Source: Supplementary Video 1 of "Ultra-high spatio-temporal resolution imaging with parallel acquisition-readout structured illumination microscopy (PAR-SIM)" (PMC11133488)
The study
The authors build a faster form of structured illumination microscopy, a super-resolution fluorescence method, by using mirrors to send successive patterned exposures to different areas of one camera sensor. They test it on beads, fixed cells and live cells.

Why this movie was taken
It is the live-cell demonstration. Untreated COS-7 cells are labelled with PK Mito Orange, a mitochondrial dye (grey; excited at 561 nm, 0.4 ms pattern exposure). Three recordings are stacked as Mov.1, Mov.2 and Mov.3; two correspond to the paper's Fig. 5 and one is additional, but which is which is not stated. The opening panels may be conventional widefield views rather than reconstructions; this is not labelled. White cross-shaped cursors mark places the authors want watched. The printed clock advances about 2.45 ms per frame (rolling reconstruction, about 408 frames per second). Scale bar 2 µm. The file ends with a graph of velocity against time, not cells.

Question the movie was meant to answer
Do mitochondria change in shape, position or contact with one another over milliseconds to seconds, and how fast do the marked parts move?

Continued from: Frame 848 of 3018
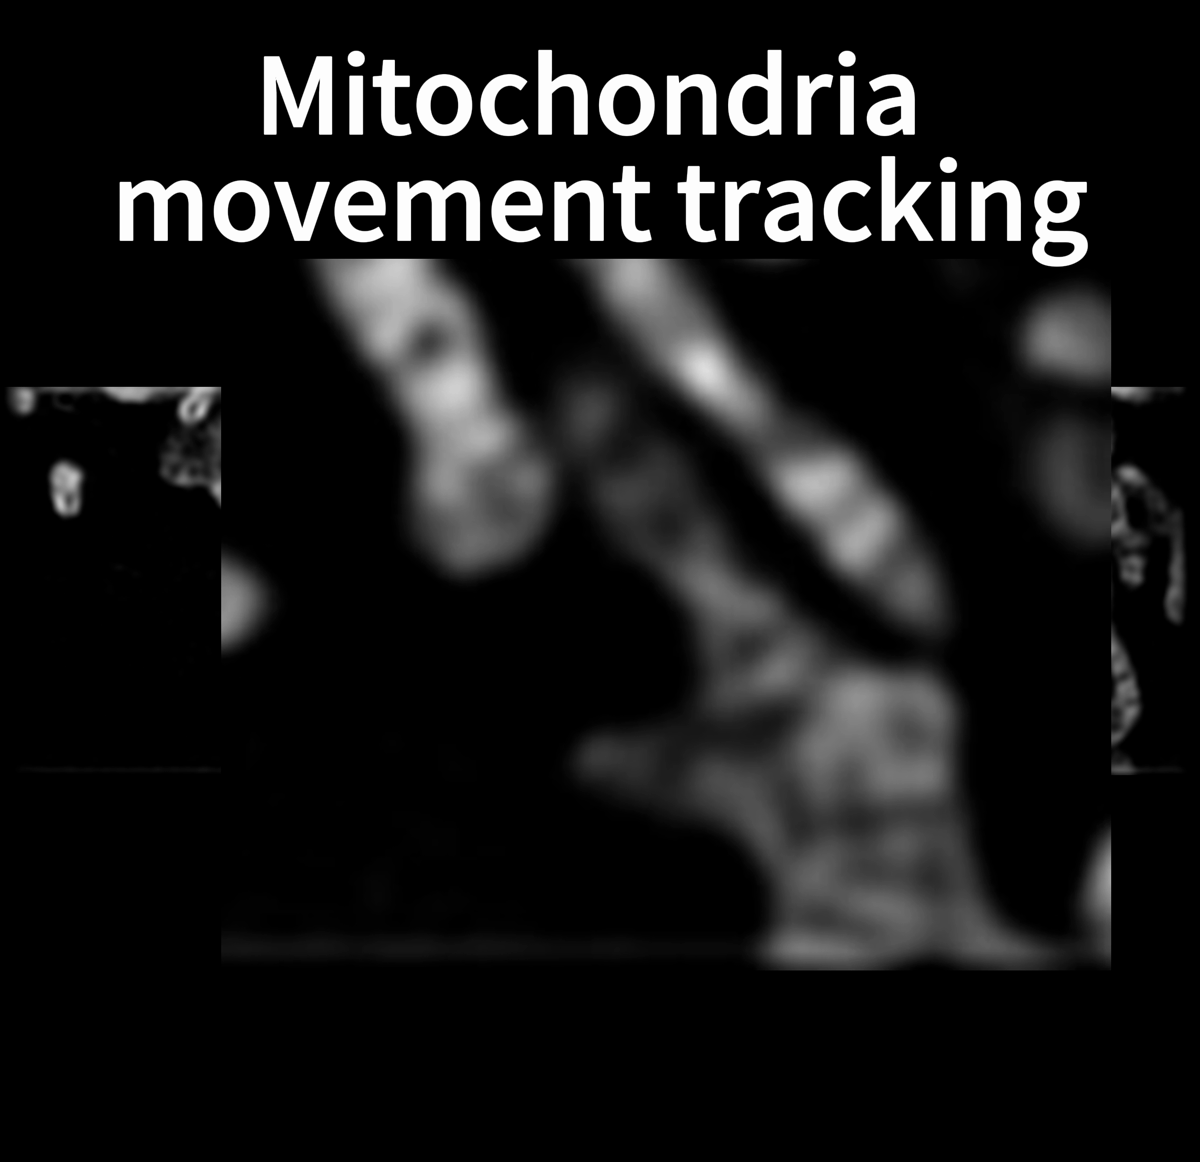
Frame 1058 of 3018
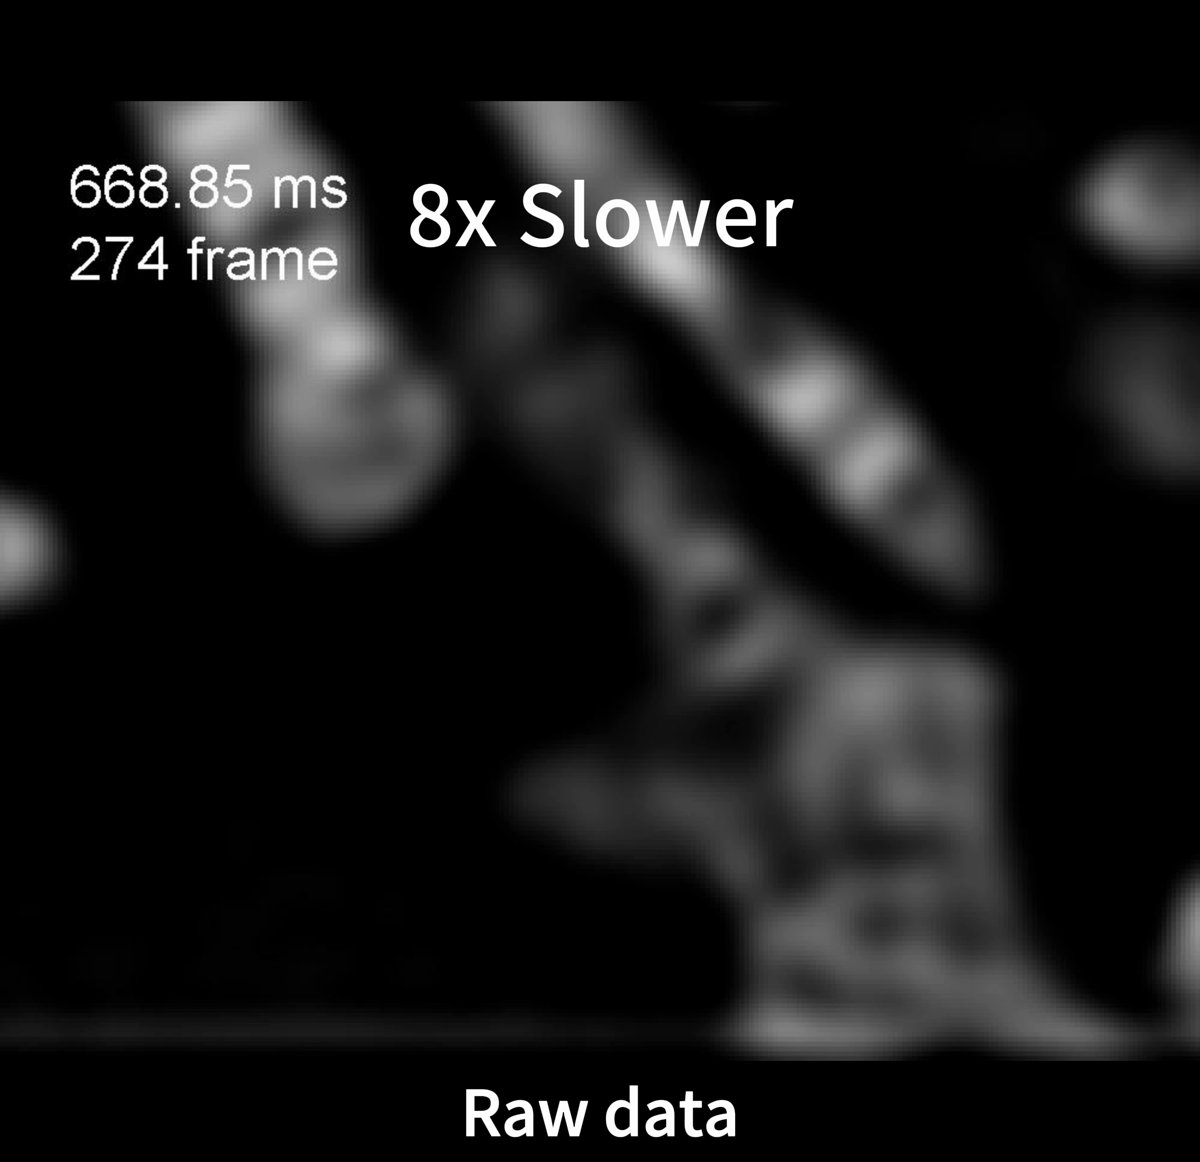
The mitochondria hold their overall arrangement over the first 0.67 s, so the thin tubule's outgrowth has not begun. The tapered point facing open cytoplasm even draws back a little toward its broad body, by less than its own width. It is blunter and dimmer by 669 ms, with most of the shift after about 240 ms. Such a small relaxation would fit a motor or ER tether pulling weakly or intermittently against membrane tension, but tilting out of focus could also shorten and dim the tip. This refines the earlier idea that the point was already under steady pull.

Inside the neighbouring rod, the two broad inner-membrane bands keep their order and place, so these probable cristae clusters are stable on this timescale. In the swollen end beside it, the mottling changes from moment to moment. Cristae can remodel within seconds in other live-cell work, but these changes are no larger than reconstruction flicker and cannot be counted as remodelling here.

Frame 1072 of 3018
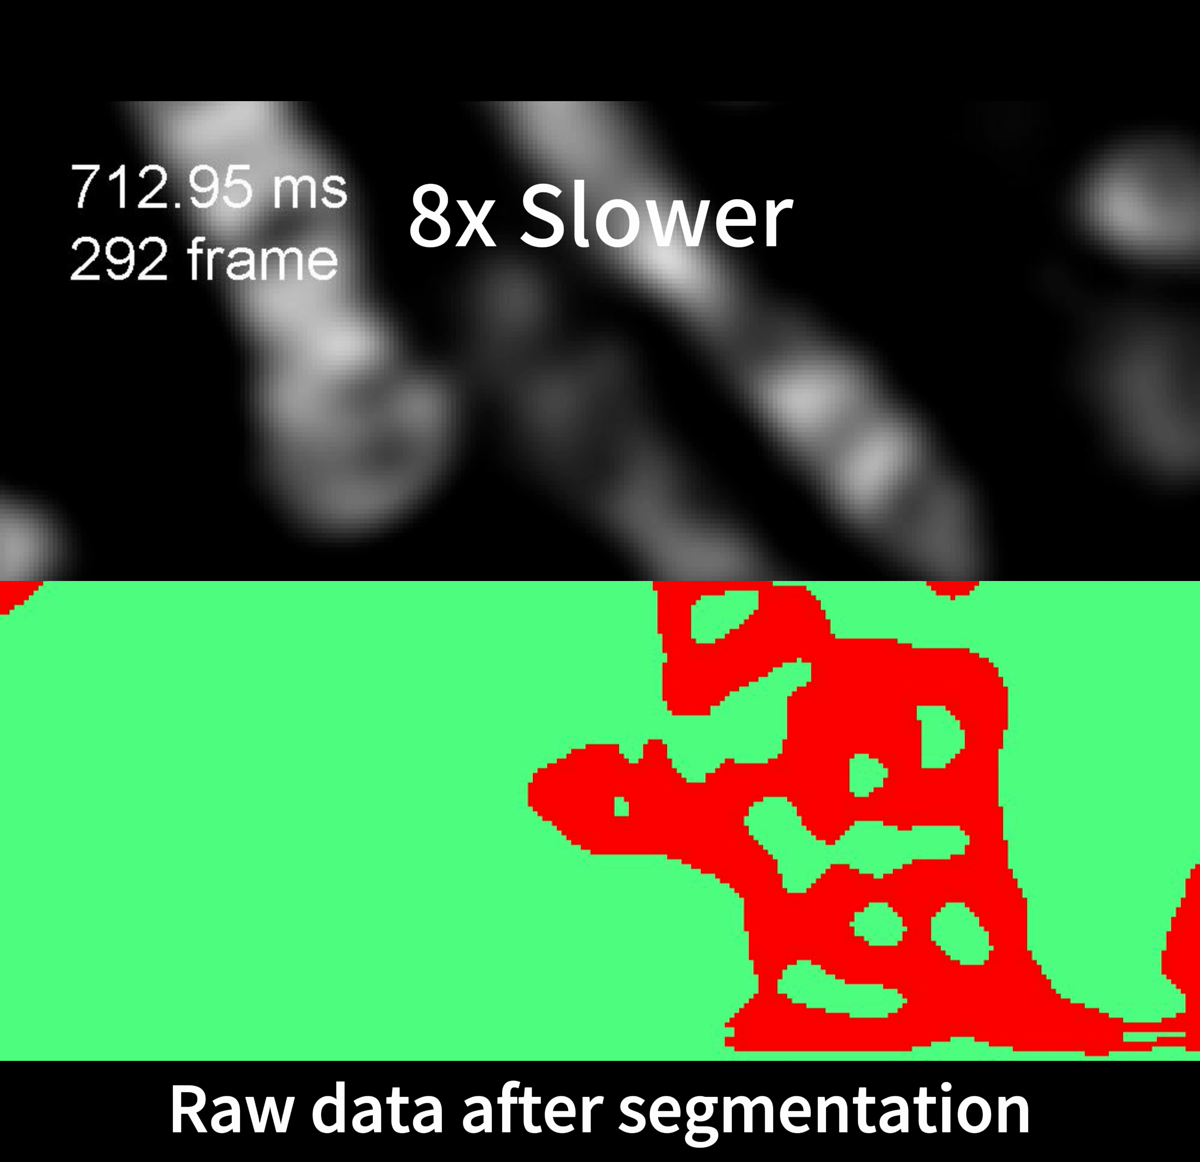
The mitochondria do not visibly move between 669 and 713 ms; the tapered point keeps its length and the neighbouring rod keeps its paired bands. That stillness cannot exclude transport: even at the roughly 0.3 µm/s seen in the earlier showing, a tip would advance only about 13 nm in 44 ms, too little to resolve here. A segmentation mask then replaces part of the view.

The mask keeps the point continuous with the broad body, supporting an outgrowth of the same mitochondrion, although overlapping organelles would also merge. Its blunt end may understate the reach of the point, since a threshold drops the faintest inner membrane. The gaps inside the body are regions of weak dye, probably matrix or spaces between overlapping mitochondria, and not holes through the organelle. The dark pattern there already shifts between moments 30 ms apart, so those gaps are not safe to follow as structures. The blank cytoplasm merely lacks dye; any microtubules or ER pulling the tip would be invisible.

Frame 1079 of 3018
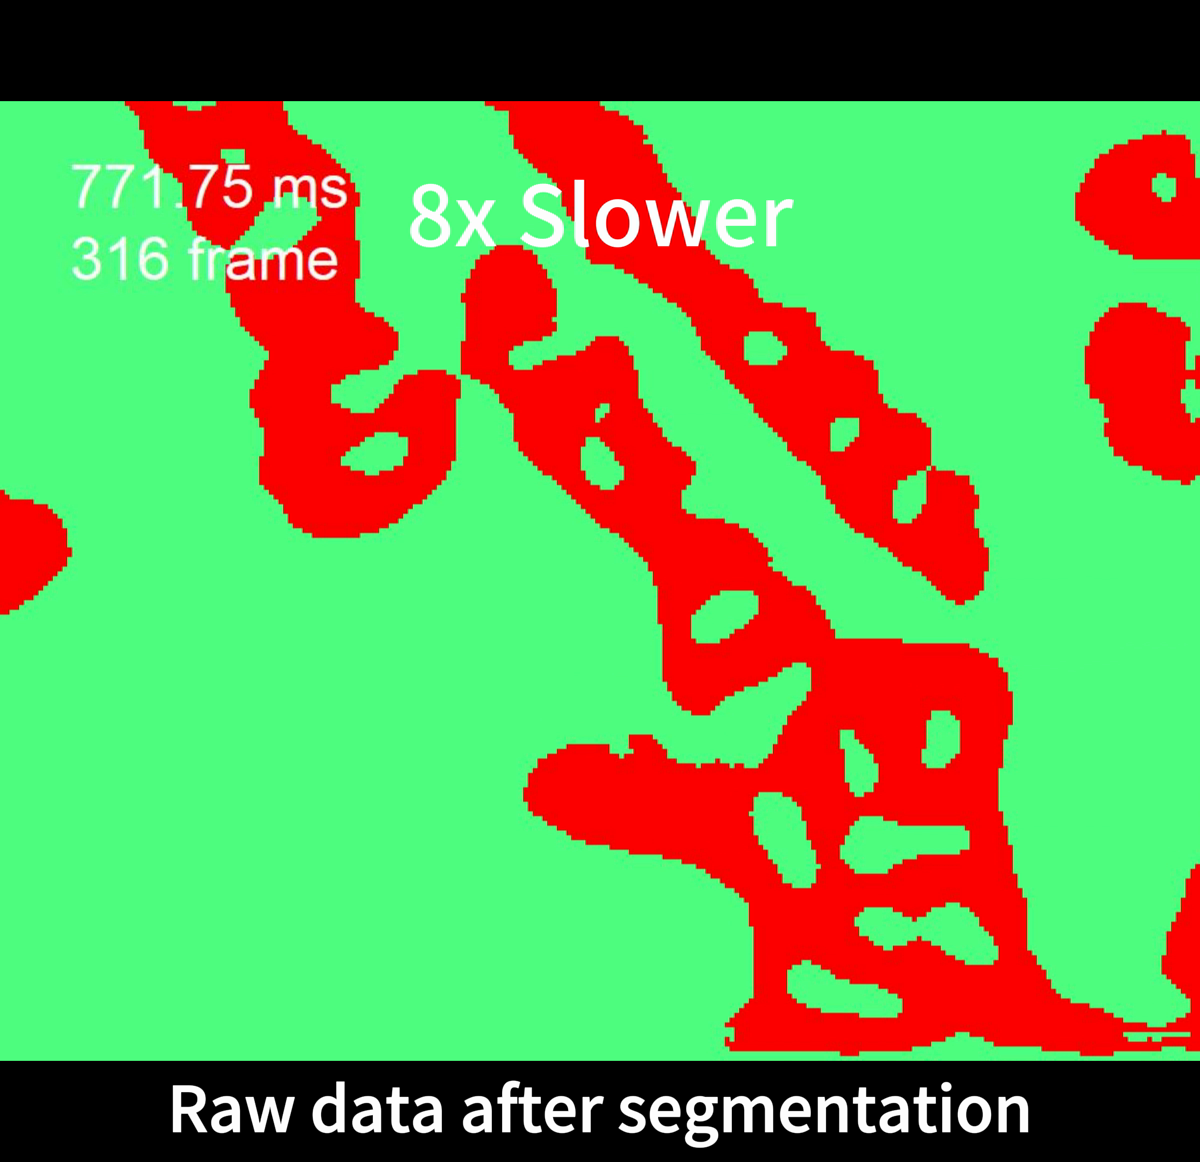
The mitochondria hold their arrangement from about 713 to 772 ms. The tapered point is still attached to the broad body, and its reach changes by no more than the ragged edge of the mask, so outgrowth has not visibly begun. The point looks fuller and rounder than it did 29 ms earlier, which more likely reflects dim inner membrane crossing the threshold than membrane being pulled in. The outer outline flickers as the inner gaps do, so only sustained displacement counts.

The neighbouring rod keeps three weak-dye gaps in order, separating its bands, which supports a stable grouping of cristae. In the broad body, two gaps merge while another splits within 29 ms. Cristae remodelling reported elsewhere takes seconds, so this is probably noise.

The swollen end now touches the dim mitochondrion beside it at a single point. That could be close apposition, but blur could bridge the gap, and nothing here shows fusion.

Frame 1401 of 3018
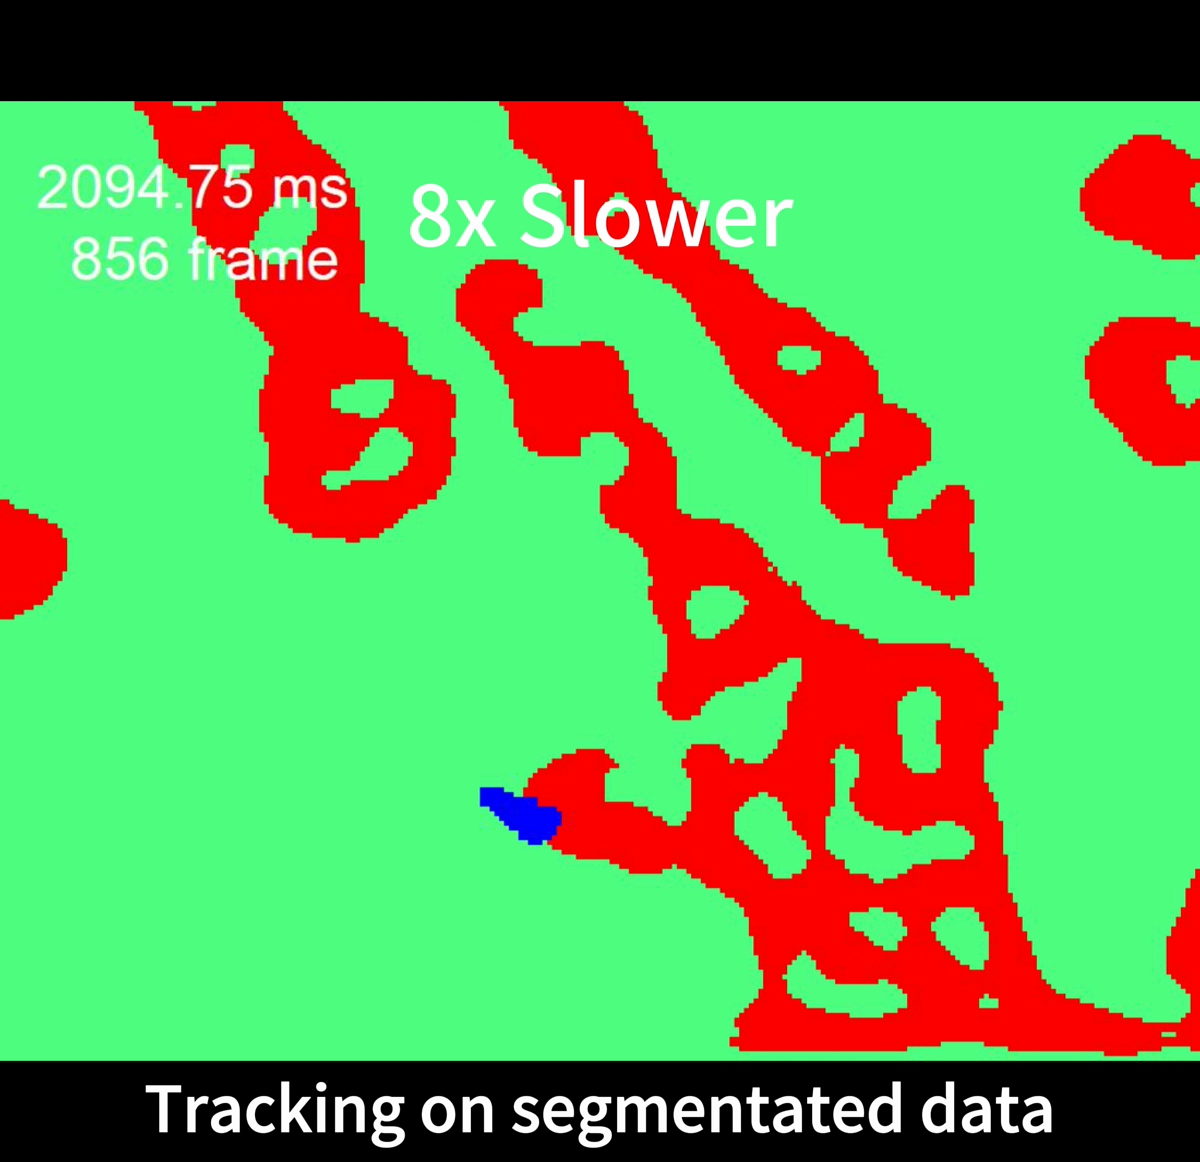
The outgrowing tip is still waiting at 2.09 s, but the arm behind it has become slimmer. From about 1.2 s a weak-dye notch appears along one side of the arm. By 1.87 to 2.09 s it has widened, leaving a narrow strand to link the tip to the broad body. This outlasts the flicker, so the arm may be thinning as a motor or ER contact tensions it, or losing inner membrane locally; bleaching below the threshold could also carve the notch. The tip's own edge has stayed within its flicker since the early draw-back. The tracking mark, shown from about 1.2 s, reaches past that edge into empty cytoplasm, so it probably records the path already retraced; it gains almost nothing here.

The broad body separates from the diagonal mitochondrion at 0.99 s and rejoins it by 1.22 s. Division and refusion that fast is unlikely, so the two probably overlap or touch, or noise opened the gap. The one-point contact at the swollen end does not persist, which argues against fusion there.

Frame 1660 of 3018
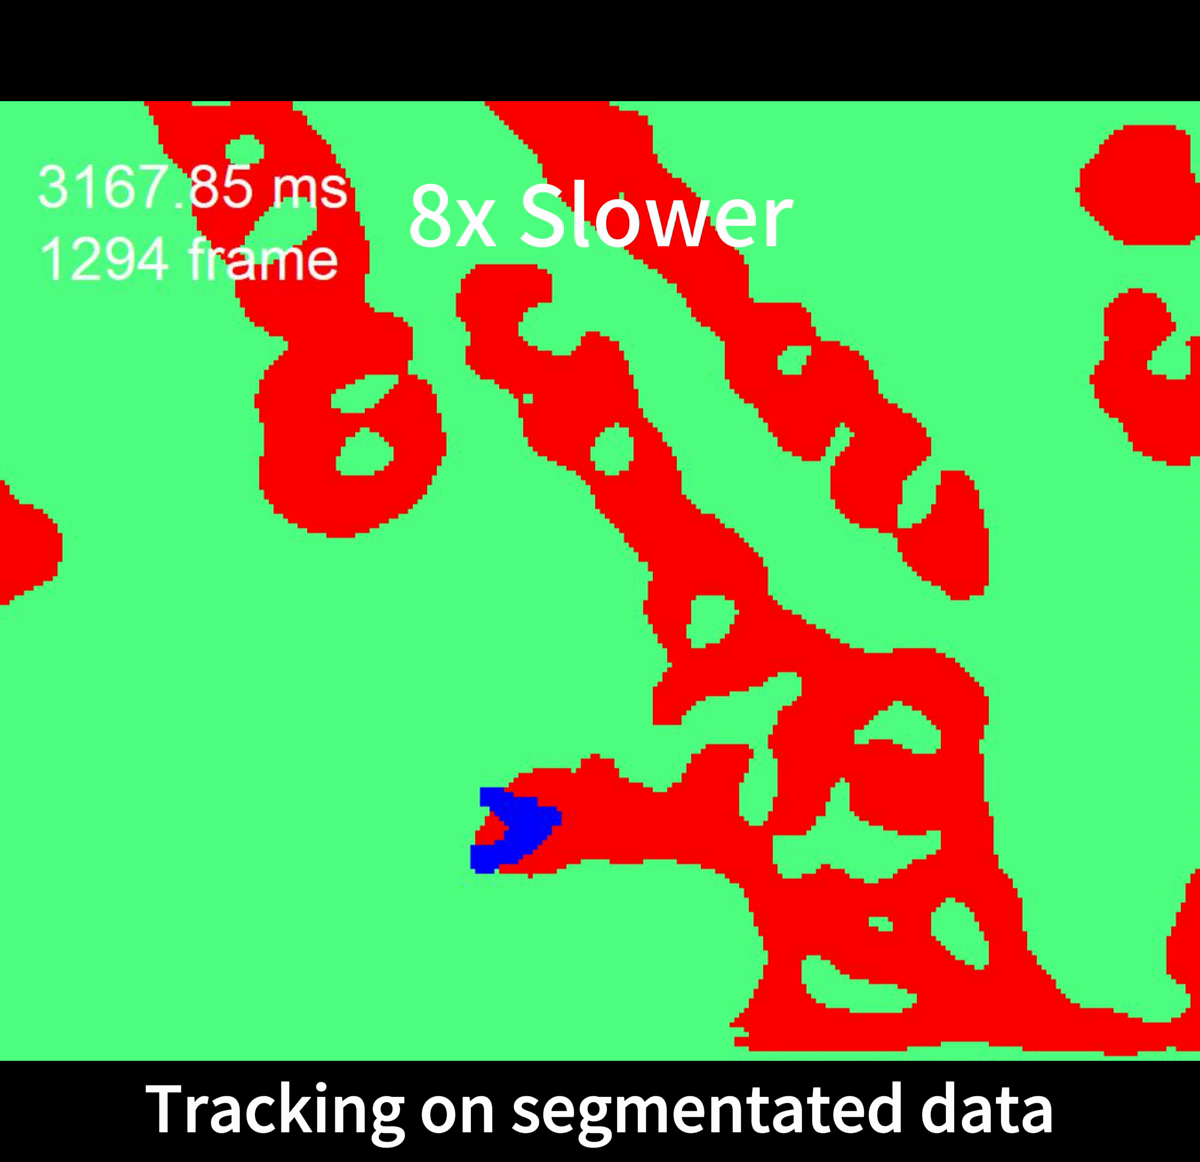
The mitochondrion is now pushing its tip out again, on a slightly different line from the one it occupied at the start. The tracking mark probably records most of the path taken: its first limb, now lying over cytoplasm the tip has left, fits the early draw-back. From about 2.3 s a second limb grows, making a V by 2.65 s, and by 3.17 s the tip regains roughly its original reach, displaced sideways.

Sustained extension after a short retreat and a wait of more than a second fits one attachment slackening and a new pull taking over, probably a motor on another microtubule or a moving ER contact. Swinging of the arm could also shift the line.

The arm's notch fills by 2.65 s and is mostly absent at 3.17 s, so the earlier idea of progressive thinning weakens; the gap was probably fluctuating dim inner membrane. The other mitochondria hold position, favouring a local force over flow or drift.

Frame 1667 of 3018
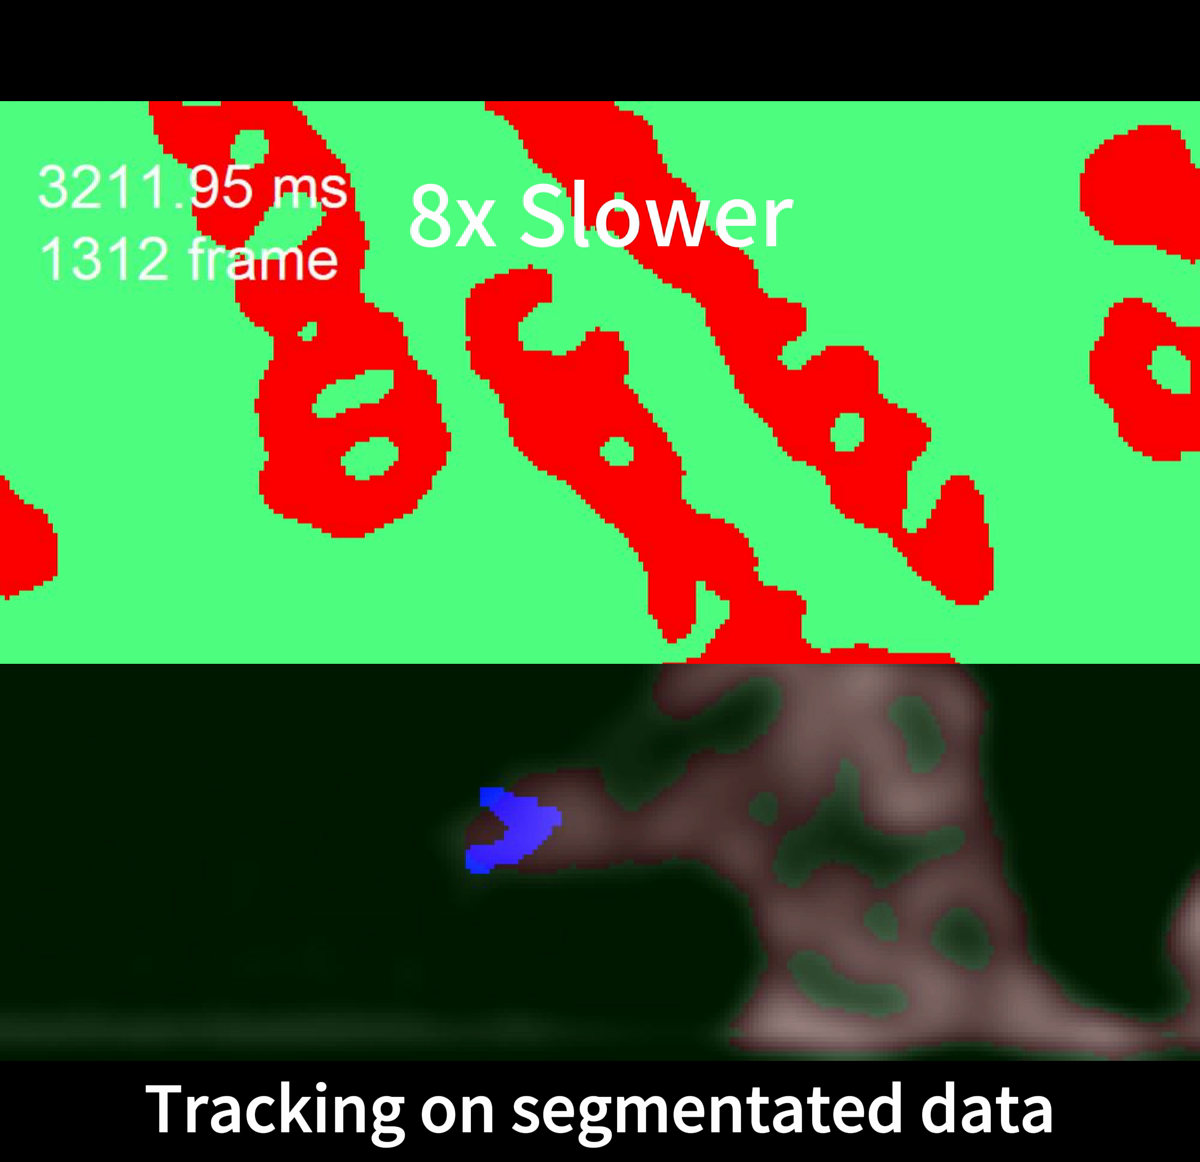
The mitochondrion barely moves between 3.17 and 3.21 s. Its tip gains no more than the flicker of the mask edge, as expected if the renewed outgrowth runs near 0.3 µm/s, or about 13 nm in this time. The dye image then begins to reappear beneath the mask.

The inner membrane now shows a graded signal: the broad body is brightest, the arm dimmer, and the tip fades into a faint haze just past the tracked end. This fits a slender extension carrying less cristae membrane, or one rising out of focus, and suggests the threshold slightly understates its reach, although blur adds some haze too. The arm is continuous with the body, without a clear break at its base, as expected for membrane drawn from that mitochondrion. The body's gaps still hold weak dye, supporting dimmer matrix or spaces between folded or overlapping tubules over true holes.

